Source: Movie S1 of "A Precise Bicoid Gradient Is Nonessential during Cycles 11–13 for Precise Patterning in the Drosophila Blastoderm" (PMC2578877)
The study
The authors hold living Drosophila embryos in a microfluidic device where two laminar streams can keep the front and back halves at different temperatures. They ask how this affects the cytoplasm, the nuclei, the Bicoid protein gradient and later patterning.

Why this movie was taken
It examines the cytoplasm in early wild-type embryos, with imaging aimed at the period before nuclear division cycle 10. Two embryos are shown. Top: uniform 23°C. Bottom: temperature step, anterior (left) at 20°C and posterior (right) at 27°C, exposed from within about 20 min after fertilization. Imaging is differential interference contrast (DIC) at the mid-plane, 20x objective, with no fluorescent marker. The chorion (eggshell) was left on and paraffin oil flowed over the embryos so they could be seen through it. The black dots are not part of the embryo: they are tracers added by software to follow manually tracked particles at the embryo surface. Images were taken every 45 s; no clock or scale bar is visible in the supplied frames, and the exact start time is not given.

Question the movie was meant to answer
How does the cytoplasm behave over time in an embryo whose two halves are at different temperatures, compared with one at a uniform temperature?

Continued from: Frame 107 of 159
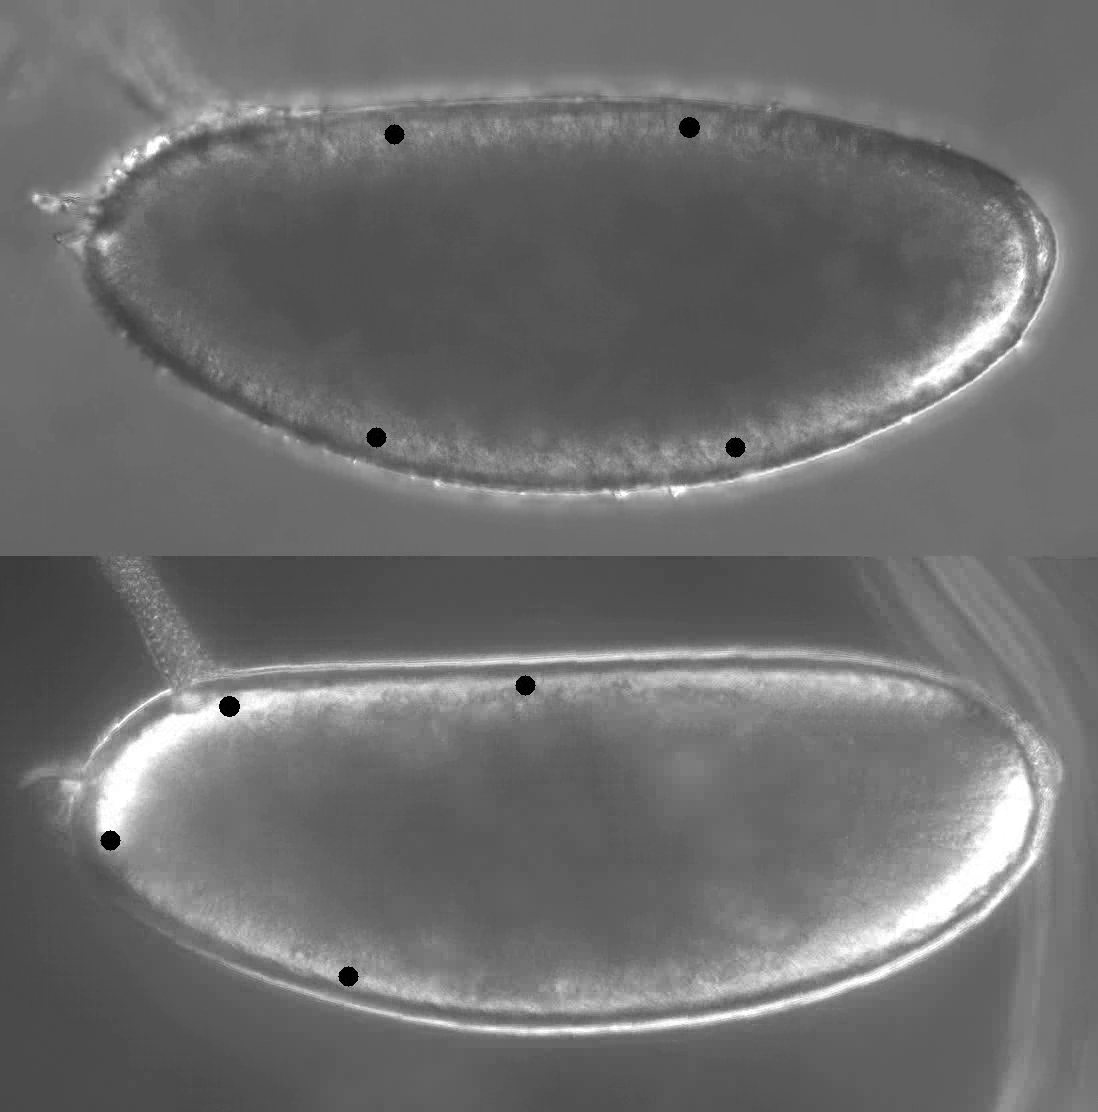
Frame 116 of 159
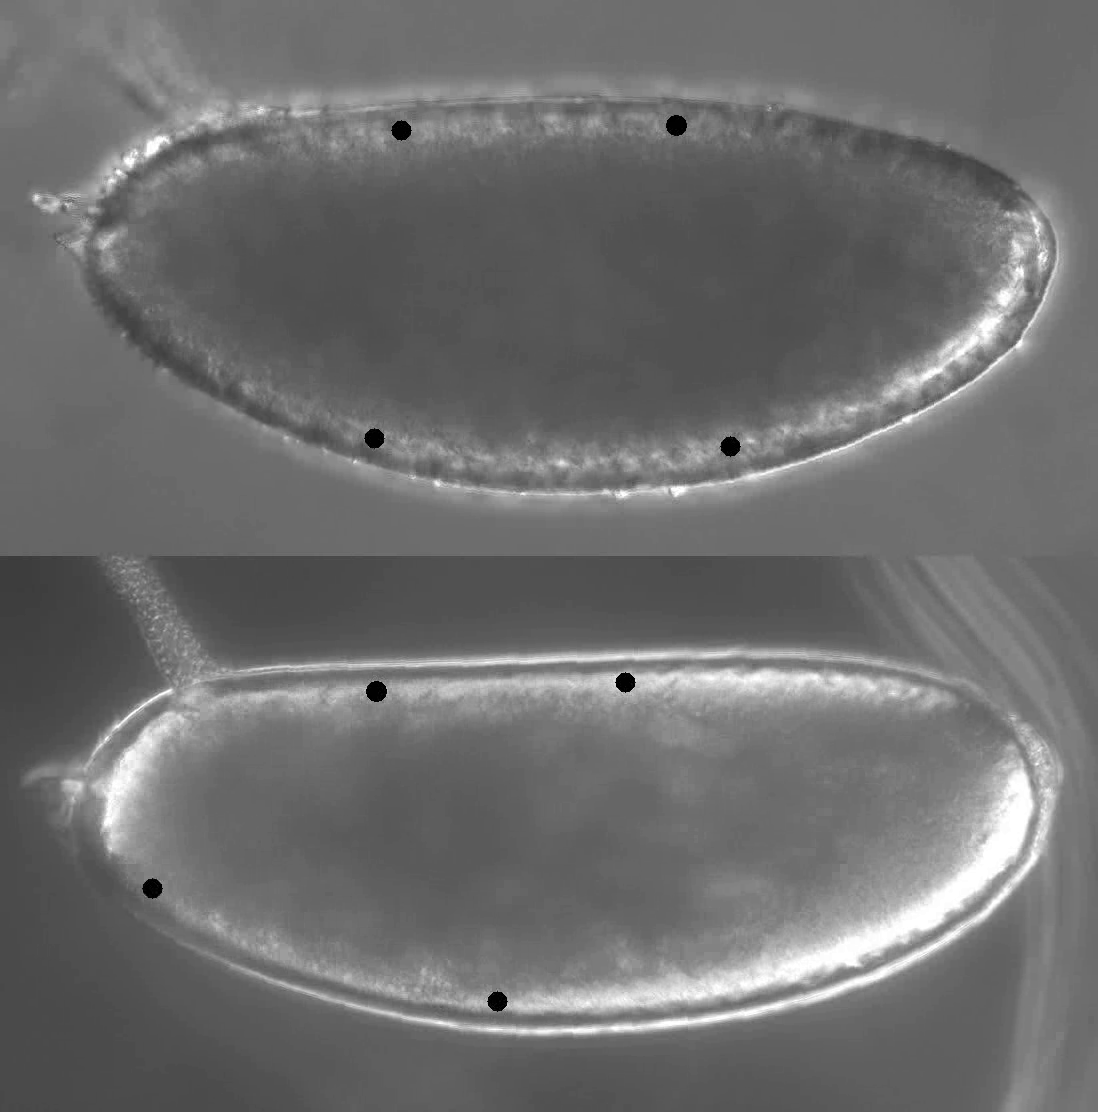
The stepped embryo completes another posterior stroke, and its two halves again end up contracting toward each other, the warm end first. Surface texture near the warm pole turns anteriorly after about 3 min, while the particles still head posteriorly: the dorsal trailing one travels 10-11% of embryo length, re-entering the warm half, then stalls in the last 2 min and begins to turn back; the ventral one covers 16%. The dorsal cool particle keeps coming (15-16% in all) and closes the gap, and the anteroventral one waits near the pole for 2-3 min, then accelerates. Dragging cannot explain followers that outlast their leader, so cool cortex is probably contracting actively as warm cortex begins its next contraction. Bright cytoplasm drains from the anterior cap.

The warm dorsal surface also becomes lobed: closely spaced bumps appear near the posterior end and extend toward mid-embryo, while the cool surface stays smooth. Nuclei with surrounding cytoplasm could be nearing the warm cortex first, or the cortex could be changing with its local cycle; no nuclei are resolved.

The 23°C embryo's surfaces converge by about 1-2% per half over 3-4 min, then relax, confirming the contraction suspected earlier. Its peripheral cytoplasm turns coarser and patchier in both halves at once, perhaps for the same reason, though focus could contribute.

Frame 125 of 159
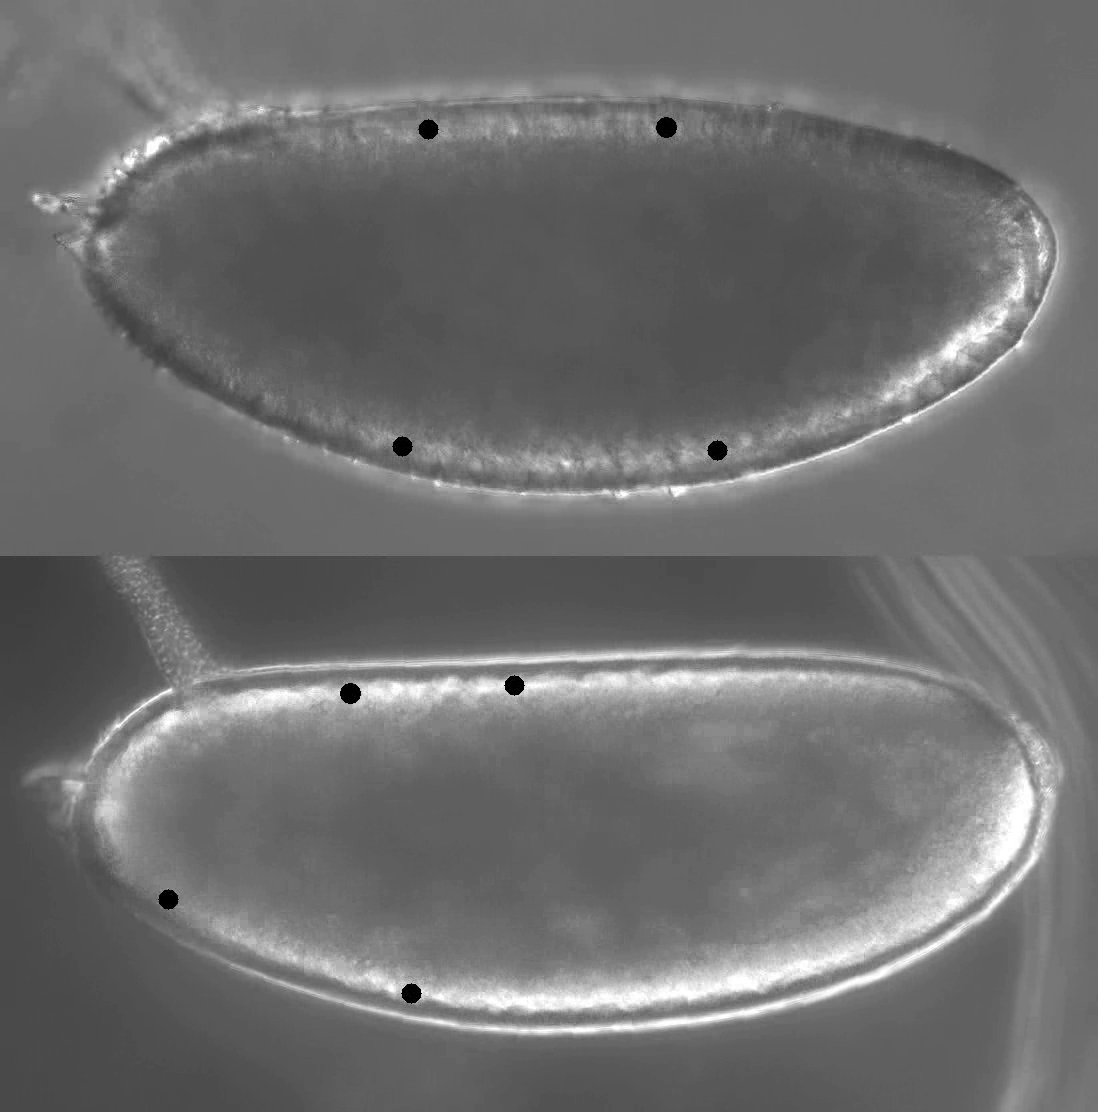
The stepped embryo again contracts from both sides before its surface flow swings toward the cool pole, which strengthens the case that each half contracts actively but at offset times. The dorsal trailing particle, starting in the warm half, moves anteriorly from the outset, while its ventral counterpart stalls for about 2 min before turning. Both cool particles meanwhile advance posteriorly, by about 2% of embryo length dorsally and 7% ventrally, then reverse nearly together after about 4 min. The last 3 min are end-to-end flow, with every particle accelerating anteriorly and yolk in the posterior half moving posteriorly by 7-9%. Cool cortex has probably relaxed while warm cortex still contracts, though some pushing is possible because the gaps keep closing slightly. The lobed warm dorsal surface smooths out, the posterior end first, so the lobes come and go with the local cycle rather than persisting. Bright cytoplasm first thins at the anterior pole, then thickens anterodorsally as this flow arrives.

The 23°C embryo contracts from both halves, by about 3% anteriorly and 1% posteriorly, then nearly stalls. Its coarse peripheral patches soften, mainly ventrally and posteriorly, without returning to their early smoothness; cycle-dependent reorganization, nuclei nearing the cortex or focus could explain this.

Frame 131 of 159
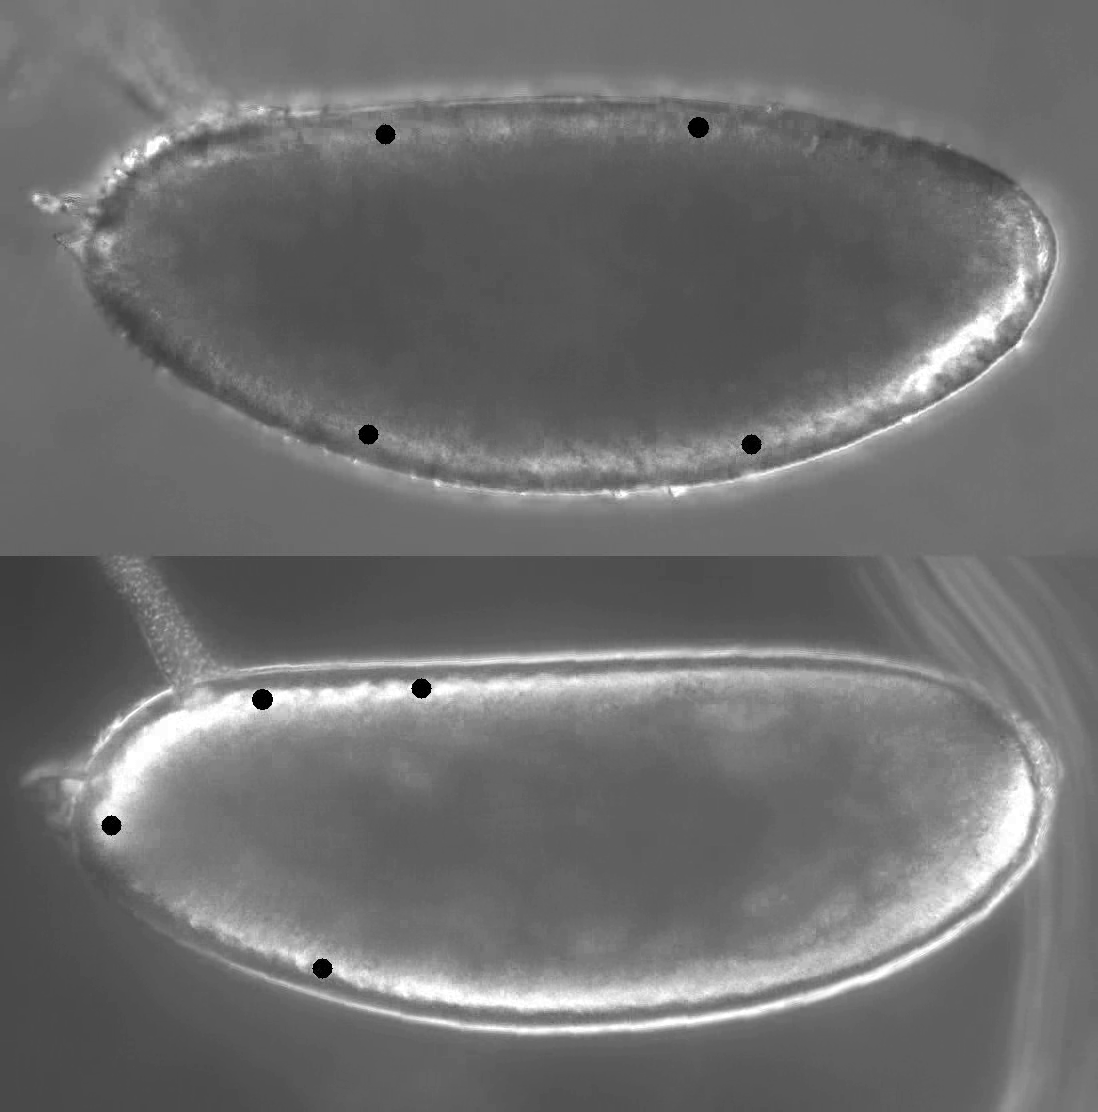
The stepped embryo's surface flow reaches the cool pole and begins to lose speed. All four particles travel anteriorly by about 9-10% of embryo length in 4.5 min, so the cool half's surface moves much like a single sheet and its cortex is probably still relaxed. After about 2 min the anteroventral particle, having rounded to the anterior pole, nearly halts; the others keep going and slow in the last 90 s, so surface bunches behind it ventrally. The ventral and dorsal streams probably meet near the pole and turn inward there, although polar cortex beginning to resist is also possible. No particle has reversed. Bright cytoplasm piles into a thick anterodorsal cap between the streams, as converging flow predicts.

The 23°C embryo relaxes from its contraction with near mirror symmetry, each half spreading 3-4%, slowly at first and fastest at the end. Its relaxation can therefore be sizeable, but the opposite halves cancel, leaving almost no end-to-end transport.

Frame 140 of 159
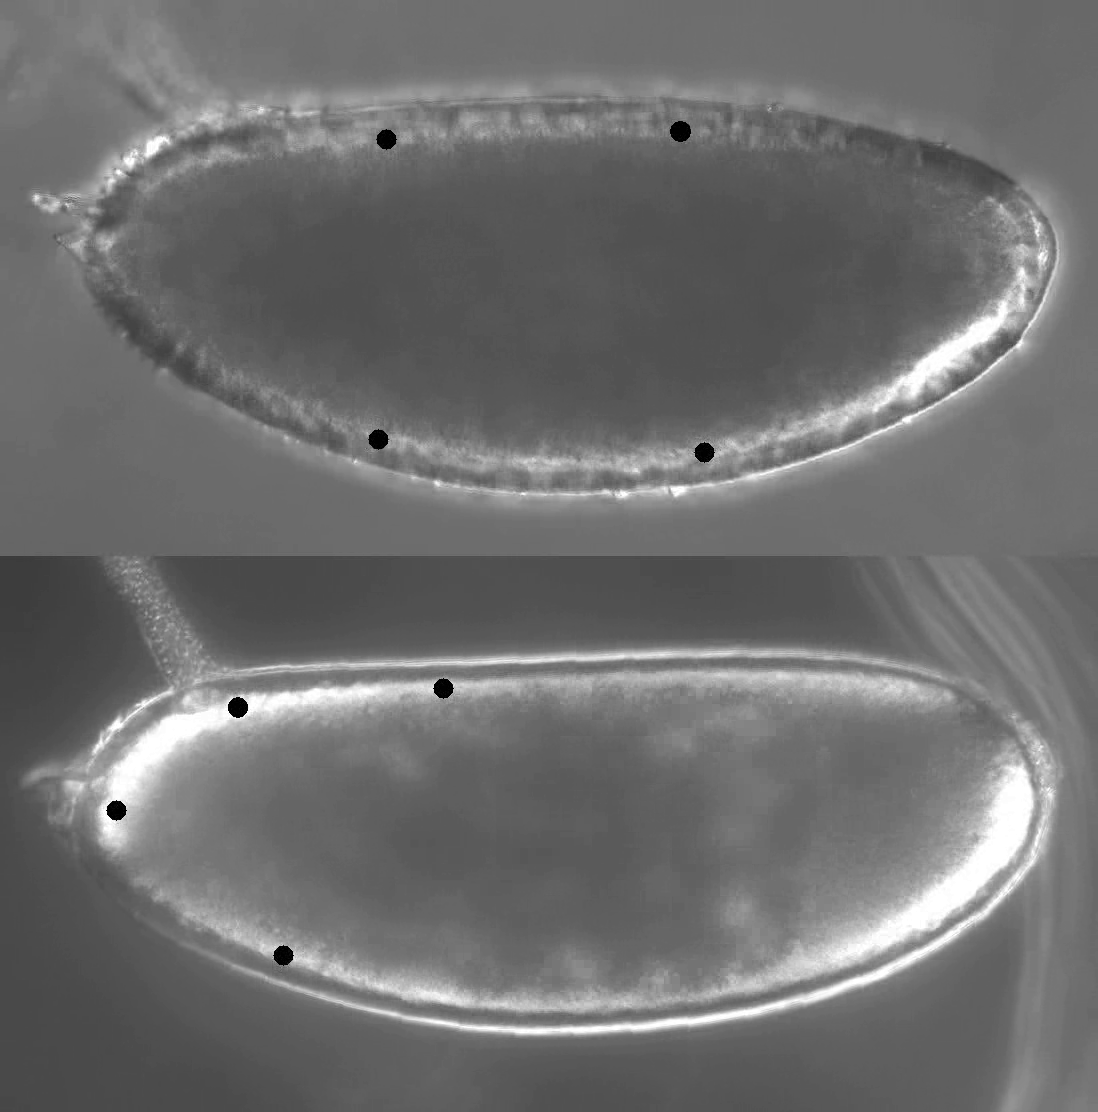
The stepped embryo starts its next posterior surface stroke while anterior polar surface is still arriving, so the flow parts again. All except the nearly stalled anteroventral particle first move anteriorly. The dorsal trailing particle turns after about 2 min and accelerates posteriorly, covering nearly 6% of embryo length, with dorsal surface behind it in the warm half already moving the same way. Its leading partner stalls a minute later and moves less than 1% back by the end; the ventral trailing particle advances about 4%, then halts. The dorsal gap widens from about 16% to 22%. Cool cortex is probably still slack near the pole as relaxing warm cortex releases the surface behind it, or cortex nearer mid-embryo contracts. Bright cytoplasm thickens posteriorly and posteroventrally while the anterodorsal cap persists, and yolk in the posterior half moves anteriorly by 10-13%, returning beneath the surface stroke.

The 23°C embryo relaxes by about 1% for 1-2 min, then contracts from both halves by 2-3%; its posteroventral tracer shows nearly 6%, but the surface around it moves only about 2%. Its peripheral cytoplasm turns patchy again, dorsally at a spacing near 3% of embryo length. Nuclei with their surrounding cytoplasm may be approaching the cortex, but none are resolved.

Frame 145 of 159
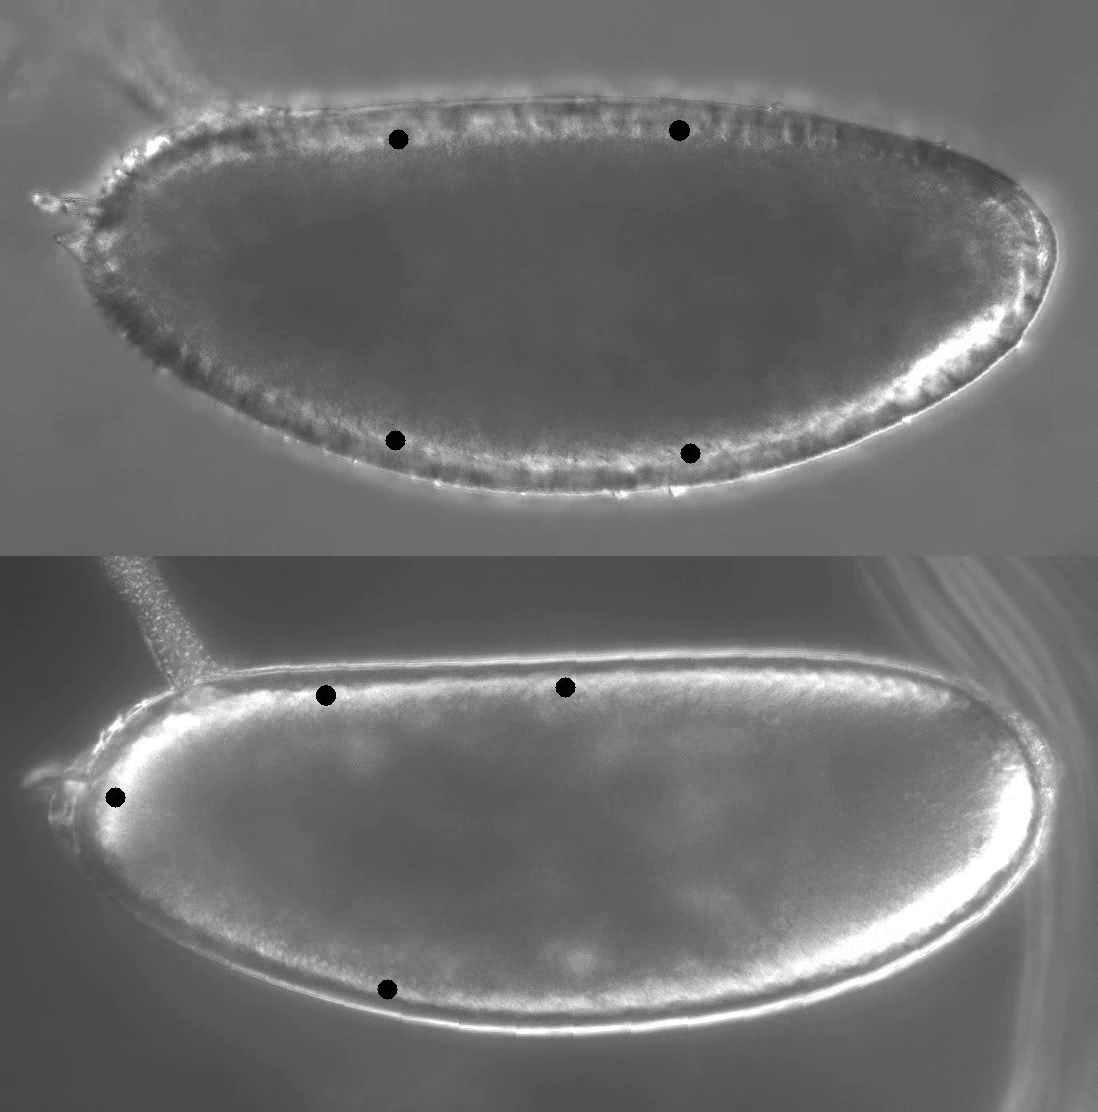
The stepped embryo's flow now runs toward the warm posterior over the cool half and mid-embryo, and its poleward split is closing out. In under 4 min the dorsal trailing particle travels about 13% of embryo length to mid-embryo, settling to a nearly steady speed, while its partner follows by 9-10%. Their gap still widens, to about 25%, so the cool dorsal surface is stretching; the pull probably comes from nearer mid-embryo, with relaxing warm cortex giving way. The halted ventral particle turns posteriorly and accelerates, covering about 8%; its final lunge is larger than the surface around it moves. The polar particle only creeps 1% dorsally, either still arriving or starting to join the dorsal stream.

Yolk, with its pale patches, moves anteriorly by about 6-9% around mid-embryo, against the surface flow, a strong internal return flow. Bright cytoplasm leaves the anterodorsal cap. The warm dorsal surface near the posterior end turns lobed again, one surface cycle after it last did.

The 23°C embryo contracts by 1-2% per half for about 2-3 min; its posterior surface then eases back slightly as the anterior stalls. Its peripheral patches persist, but nuclei remain unresolved.

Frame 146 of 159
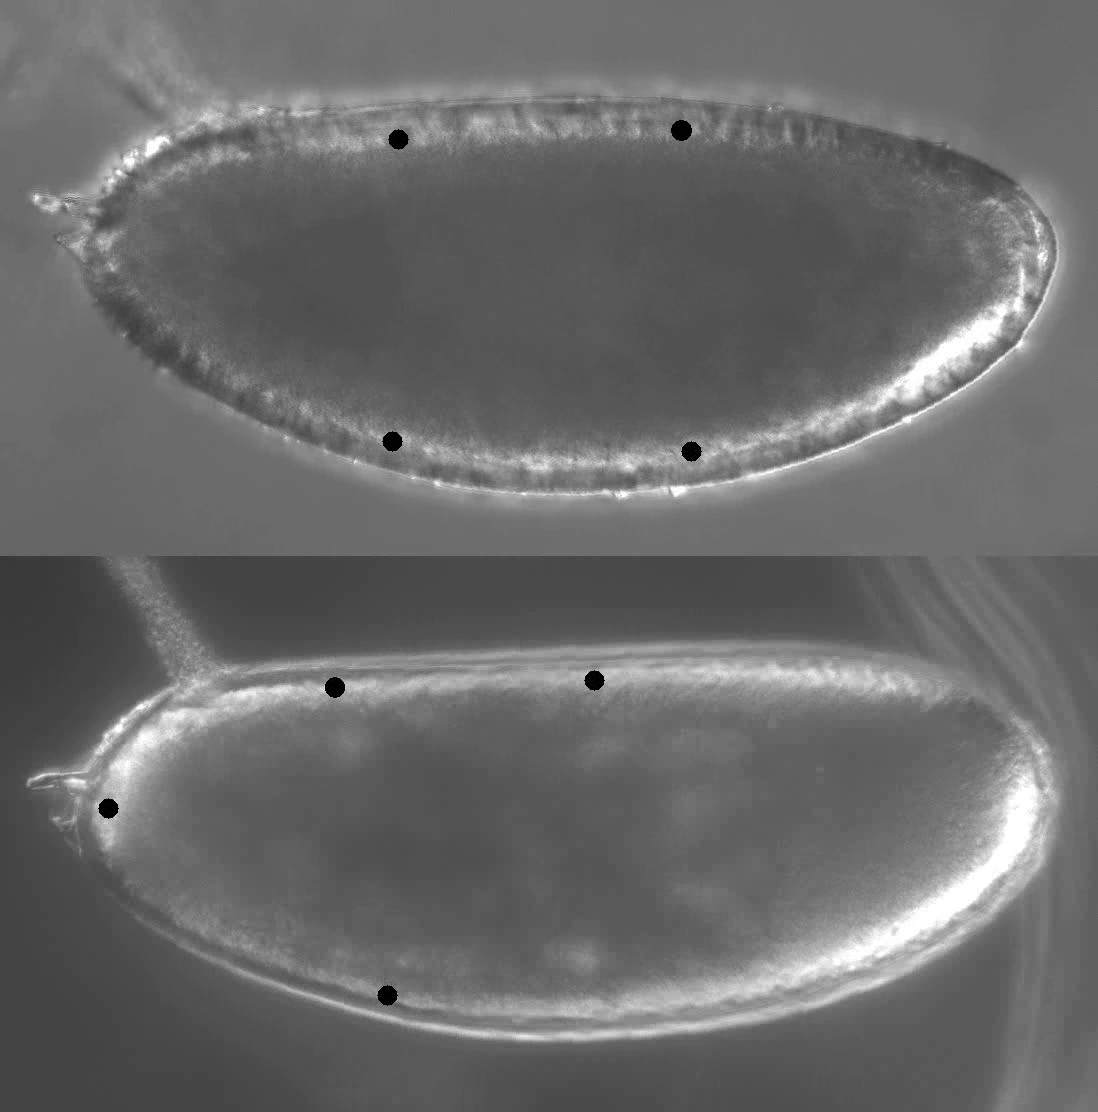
The stepped embryo's dorsal surface keeps streaming toward the warm posterior and stretching, while its ventral particle appears to pause. In 45 s the dorsal trailing particle moves about 3% of embryo length, near its earlier steady speed, and crosses into the warm half; its cool partner follows by only 1%, widening their gap to about 27%. Relaxing warm cortex, or cortex contracting near mid-embryo, probably still pulls on cool surface that yields.

The ventral particle gains no ground after its overlong step, so its pause need not mean that the surface stopped. The polar particle slips about 1% ventrally, reversing its dorsal creep. It may be starting to return along the ventral side, but the focal plane shifts sharply and the whole image dims here, so this and the dimmer anterodorsal cap are uncertain. Yolk at and anterior to mid-embryo still moves anteriorly by 1-2%, so the internal return flow continues there, while in the far posterior it has nearly stopped.

The 23°C embryo spreads by 0.3% or less, at most the onset of relaxation.

